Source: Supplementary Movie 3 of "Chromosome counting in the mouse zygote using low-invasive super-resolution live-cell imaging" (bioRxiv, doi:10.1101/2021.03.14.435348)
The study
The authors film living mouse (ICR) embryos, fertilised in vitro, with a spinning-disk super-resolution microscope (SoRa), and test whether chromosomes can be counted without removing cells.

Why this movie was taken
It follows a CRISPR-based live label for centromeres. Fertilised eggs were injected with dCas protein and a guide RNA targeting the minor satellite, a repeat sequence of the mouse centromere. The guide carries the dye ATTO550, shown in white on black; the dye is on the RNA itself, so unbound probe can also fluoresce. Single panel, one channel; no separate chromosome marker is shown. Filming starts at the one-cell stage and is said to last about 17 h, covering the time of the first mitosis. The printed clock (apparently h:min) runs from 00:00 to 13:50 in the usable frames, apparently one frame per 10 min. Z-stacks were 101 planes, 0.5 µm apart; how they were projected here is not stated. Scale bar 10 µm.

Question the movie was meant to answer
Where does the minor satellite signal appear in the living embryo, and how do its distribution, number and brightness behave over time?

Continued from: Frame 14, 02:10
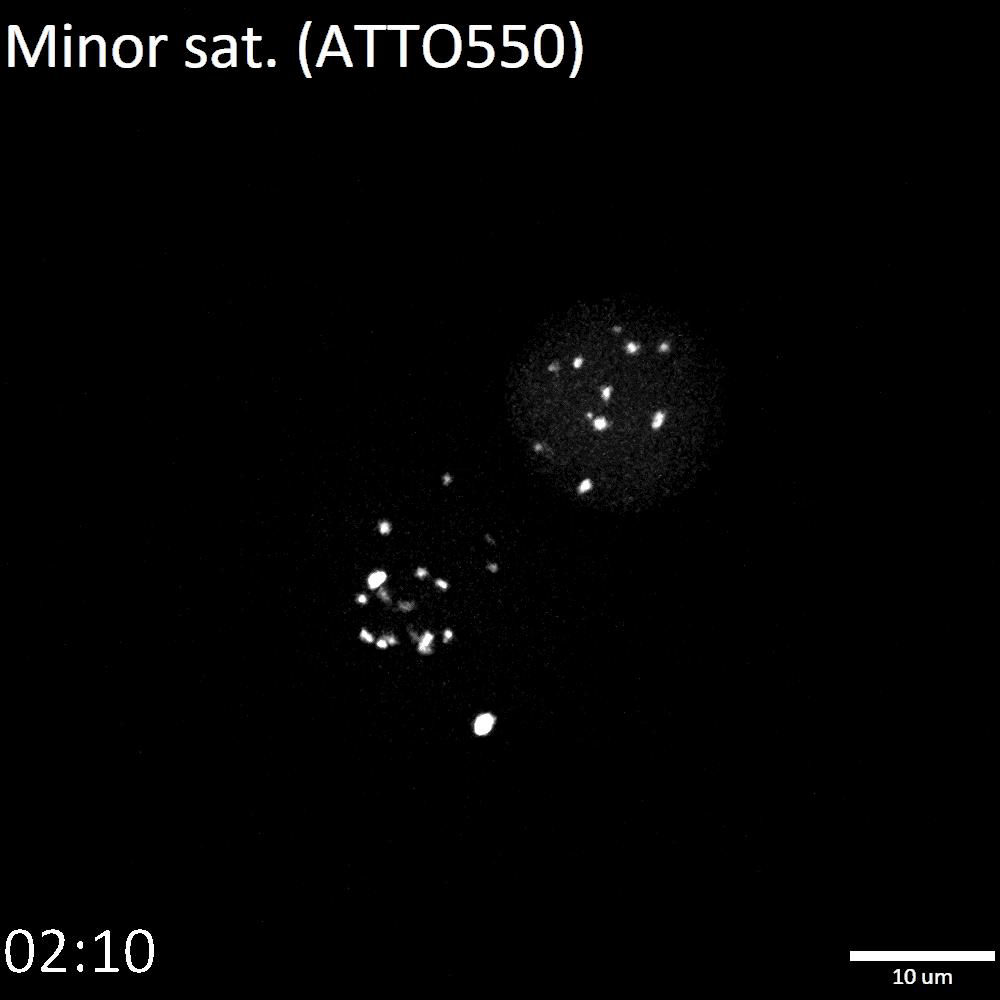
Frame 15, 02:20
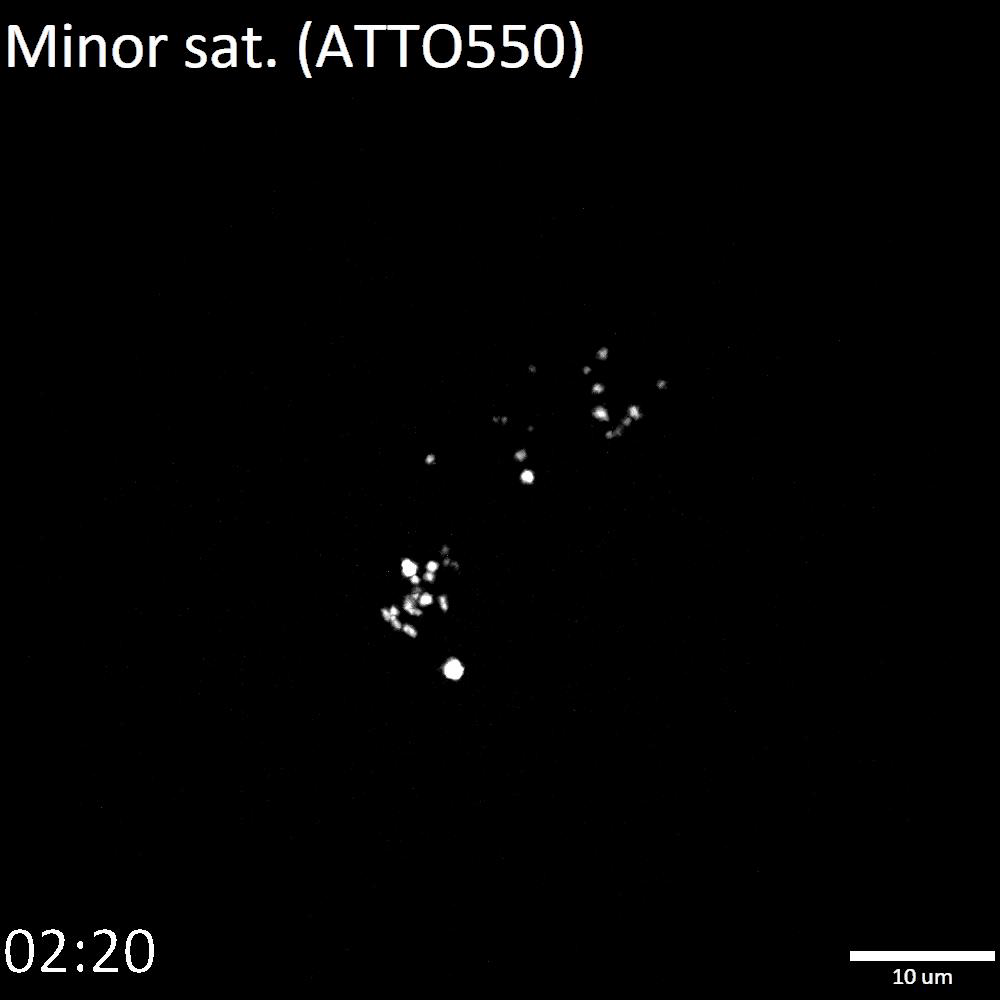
The zygote is now in early mitosis (prometaphase): the smaller pronucleus has also lost its barrier, no more than 20 min after the larger one. Its haze and outline are gone, and the brightest focus at its edge now lies about 4 µm nearer the larger set, probably just beyond the former boundary. This second, delayed loss strengthens the case for sequential envelope breakdown.

The larger set keeps compacting. Its ring has collapsed into a clump with foci filling the middle, so the precursor body has probably dissolved, and the far bright focus comes from about 10 to 6 µm from the clump's centre. Microtubules capturing chromosomes could draw it in, though none are labelled. One dim outlier remains apart, so gathering is incomplete, and the two parental sets are still distinct.

In the smaller set about 15 mostly dimmer foci now show, some in close pairs. Clusters are probably opening, but pairs may be sisters or neighbours, and dimming could reflect probe loss or greater depth.

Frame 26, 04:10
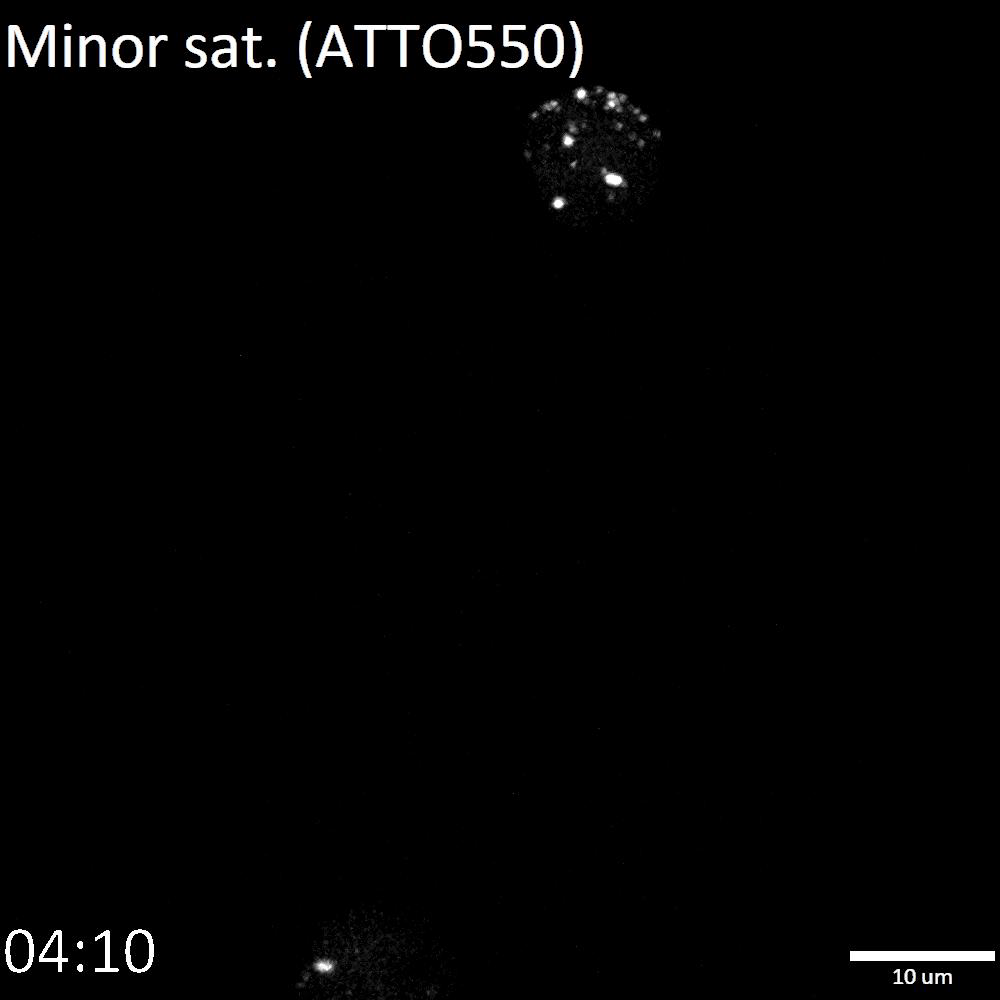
The embryo has completed its first chromosome segregation, and each daughter set is rebuilding a nucleus. By 02:40 both parental sets lie in one band, probably gathered by spindle microtubules; its half on the side of the larger pronucleus still has the brighter foci, so the sets probably lie side by side. The far bright focus stays in place until then, so my reading that it was being drawn in was premature. At 02:50 it is gone and a similarly bright focus sits at the band's end, about 9 µm away, so it probably joined within 10 min.

A metaphase plate about 12 µm long holds through 03:20. It shows roughly 50 foci, more than 40, so some sister centromeres are probably resolved. At 03:30 it broadens to about 60 foci and its brightest focus stretches to about 2.5 µm along the later division axis, suggesting anaphase onset. By 03:40 two sets of about 30 foci lie 26 µm apart, and by 03:50 about 44 µm. Each carries an outsized focus, so sister centromeres have separated and probe has been inherited.

By 04:10 the sets are nearly 60 µm apart and haze fills both, implying envelopes and import have returned. In the more fully visible nucleus, many centromeres line the side away from its sister, probably because they led poleward. Cytokinesis is unlabelled, and the other nucleus is cut off, preventing a full count.

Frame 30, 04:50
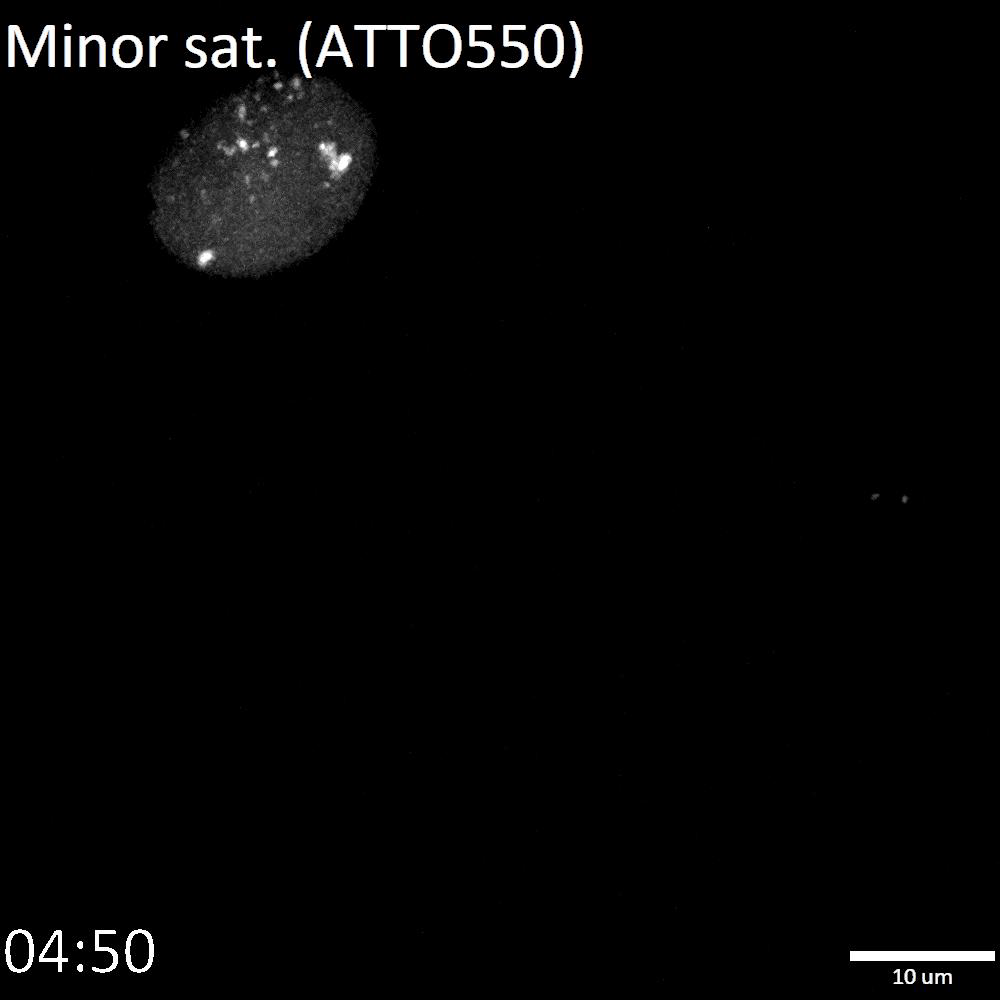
The embryo is now in early interphase of what is presumably the two-cell stage, and its daughter nucleus is growing by import. The visible nucleus enlarges at every step, from about 9.5 µm across to an oval of roughly 17 by 13 µm. Its haze brightens within a sharp outline, which supports my reading that the envelope and import have returned. Chromatin is probably decondensing as the envelope expands, although no chromatin marker shows it.

Centromeres spread out with this growth. The cap seen at 04:10 loosens into scattered foci, still mostly in the far half, and one compact bright focus opens into a lobed cluster about 3 µm long. Another bright focus stays at the nuclear edge, probably tethered there. Roughly 25–35 foci, depending on the detection threshold, fall short of 40, and rising haze hides dim ones.

The sister nucleus leaves view as the visible one shifts more than 20 µm, probably because the embryo turns or drifts. A faint pair that first shows at 04:40, about 45 µm away, lacks nuclear haze; it may be probe aggregate or polar-body material.

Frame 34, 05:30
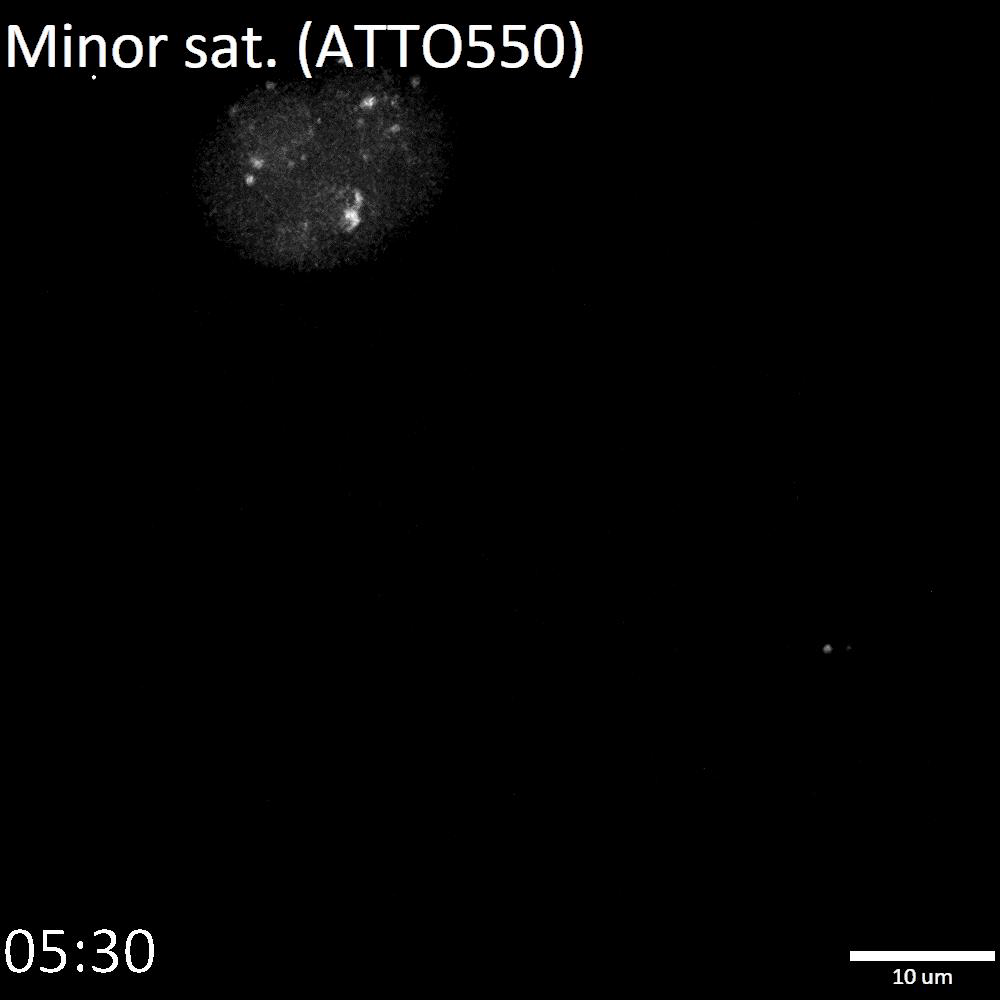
The daughter nucleus stays in early interphase, but its rapid growth has slowed and its centromeres are changing position and packing. Haze remains confined to an oval about 17.5 by 14 µm, so the envelope is evidently intact. The bright edge focus opens into a dimmer pair by 05:10 and lies inside the outline by 05:30, so my reading of a tether at the envelope is weakened. The other cluster bends and stretches, consistent with decondensing, compliant centromeric chromatin.

The line joining these two clusters turns steadily by about 60° and shortens from about 12 to 7.5 µm, suggesting that the nucleus or its contents rotate, partly out of plane. The distant faint pair turns less, so embryo rotation alone may not explain this.

By 05:30 a faint rounded body about 5 µm across has foci around it, possibly a re-forming nucleolus precursor body. Haze and foci both dim and the outline blurs, so bleaching or greater depth could explain the lower count; this need not mean probe release.

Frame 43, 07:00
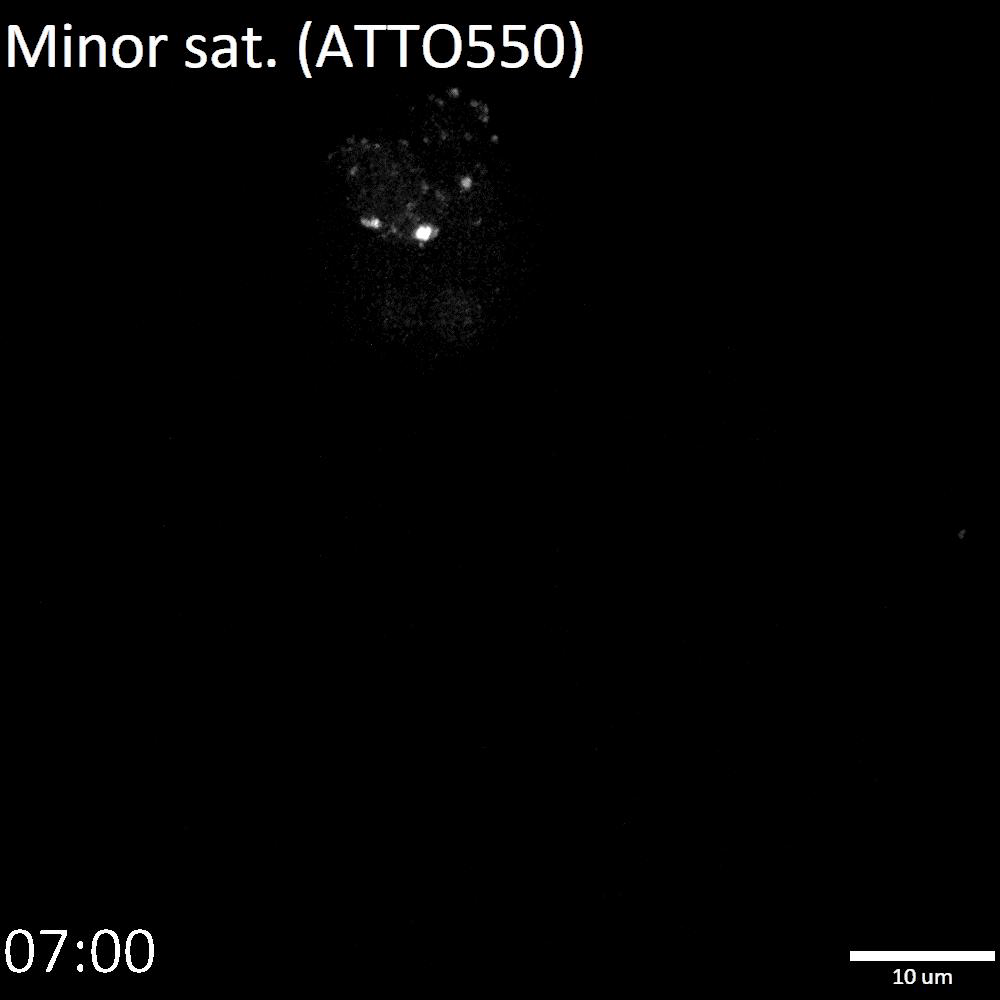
The daughter nucleus is reorganising in interphase: nucleolus precursor bodies are probably becoming established and centromeres are gathering around them. The faint rounded body at 05:30 becomes one of several probe-retaining domains by 05:40–05:50. By 07:00 dim foci outline two of these, about 7 and 5 µm across, recalling the pronuclear rings and supporting my tentative precursor-body reading. Two fainter domains lack obvious foci, so centromeres are unevenly shared; fixed early two-cell embryos likewise have some precursor bodies without satellite signal (PMC3517311).

The strongest cluster loosens to about 3 µm by 05:40, then contracts to a bar by 06:00 and a bright, roughly 1.2 µm spot by 06:40. My decondensation reading therefore does not describe a lasting trend. The cluster lies over a domain at the opposite side of the nucleus until about 06:20, then moves off it and ends at the larger body's edge, while its distance to a second cluster falls from about 8 to 4 µm. Tethering could draw them together, although rotation also shortens projected distances.

Nucleoplasmic haze fades as these foci strengthen, arguing against uniform bleaching alone. Free probe may be lost or redistributed, but compaction also concentrates bound signal, so brightness need not mean new binding.

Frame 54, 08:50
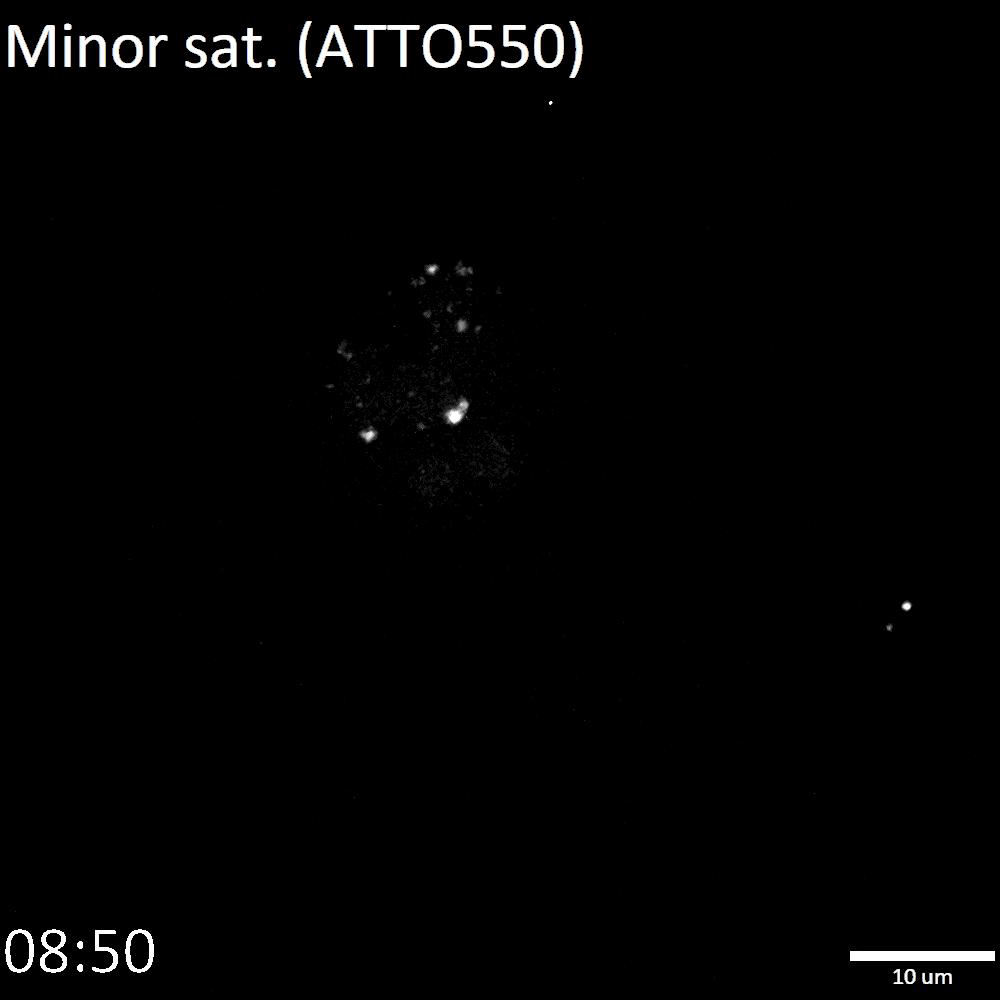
The daughter nucleus stays in interphase and keeps its architecture: dim centromeres still outline the same two precursor-body domains, while the other two domains remain nearly free of foci. The pattern turns by about 20–25° as the nucleus drifts roughly 12 µm, mostly before 08:10, so the nucleus or whole embryo is probably rotating.

The two brightest clusters move apart from about 4 to 6 µm by 08:00 and then hold, so my suggestion that tethering was drawing them together is not supported. The focus-poor domains meanwhile come about 2 µm nearer the brightest cluster. Tilting out of plane or bodies shifting within the nucleus could do both. That cluster opens into two foci about 1.3 µm apart by 07:20, merges around 08:00, and is two-lobed again by 08:50, a reversible change rather than centromere gain.

Haze in the precursor bodies and nucleoplasm keeps fading while bound foci persist, suggesting loss of free probe. The distant pair brightens, making uniform bleaching less likely, though depth may contribute; it still lacks nuclear haze.

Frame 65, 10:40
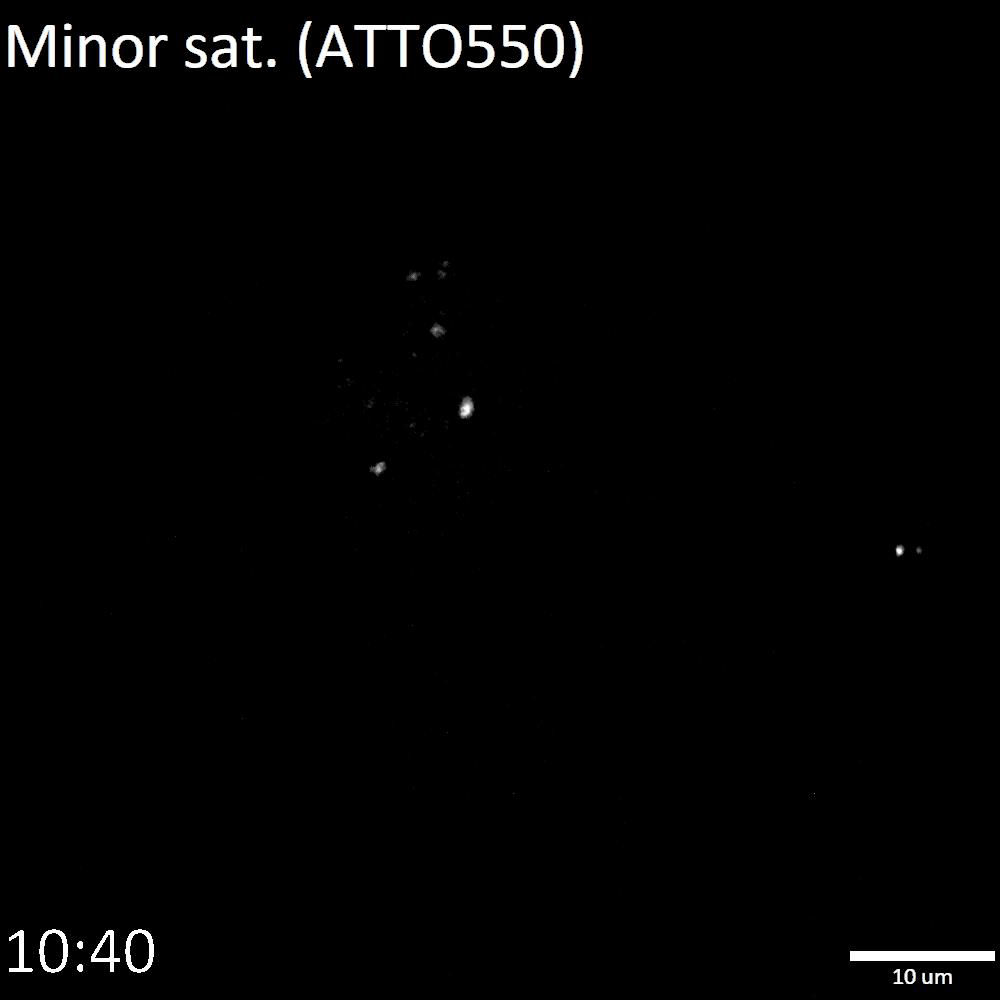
The daughter nucleus stays in interphase with no sign of mitotic gathering, while its minor satellite label fades unevenly. Haze in the precursor bodies and nucleoplasm is almost gone by 10:20. Many dim foci also drop out, leaving about half a dozen clear ones by 10:40, so my note that bound foci persist now holds only for the strongest. Bleaching, probe dissociation or guide RNA breakdown could explain this; centromere loss is not implied. One focus dims around 09:30–09:40 and then recovers, so depth or packing also matters.

The brightest cluster closes into one oval by 09:10 and stays compact. It moves from about 6 to 7.4 µm from the second cluster as their joining line turns about 20°, while the far group of foci shifts about 1.5 µm with little turning. Tilting or internal rearrangement therefore fits better than rigid in-plane rotation.

The distant pair swings more than 10 µm while the nucleus barely moves, so it is probably not anchored to this cell; drifting aggregate or a moving polar body remains possible.

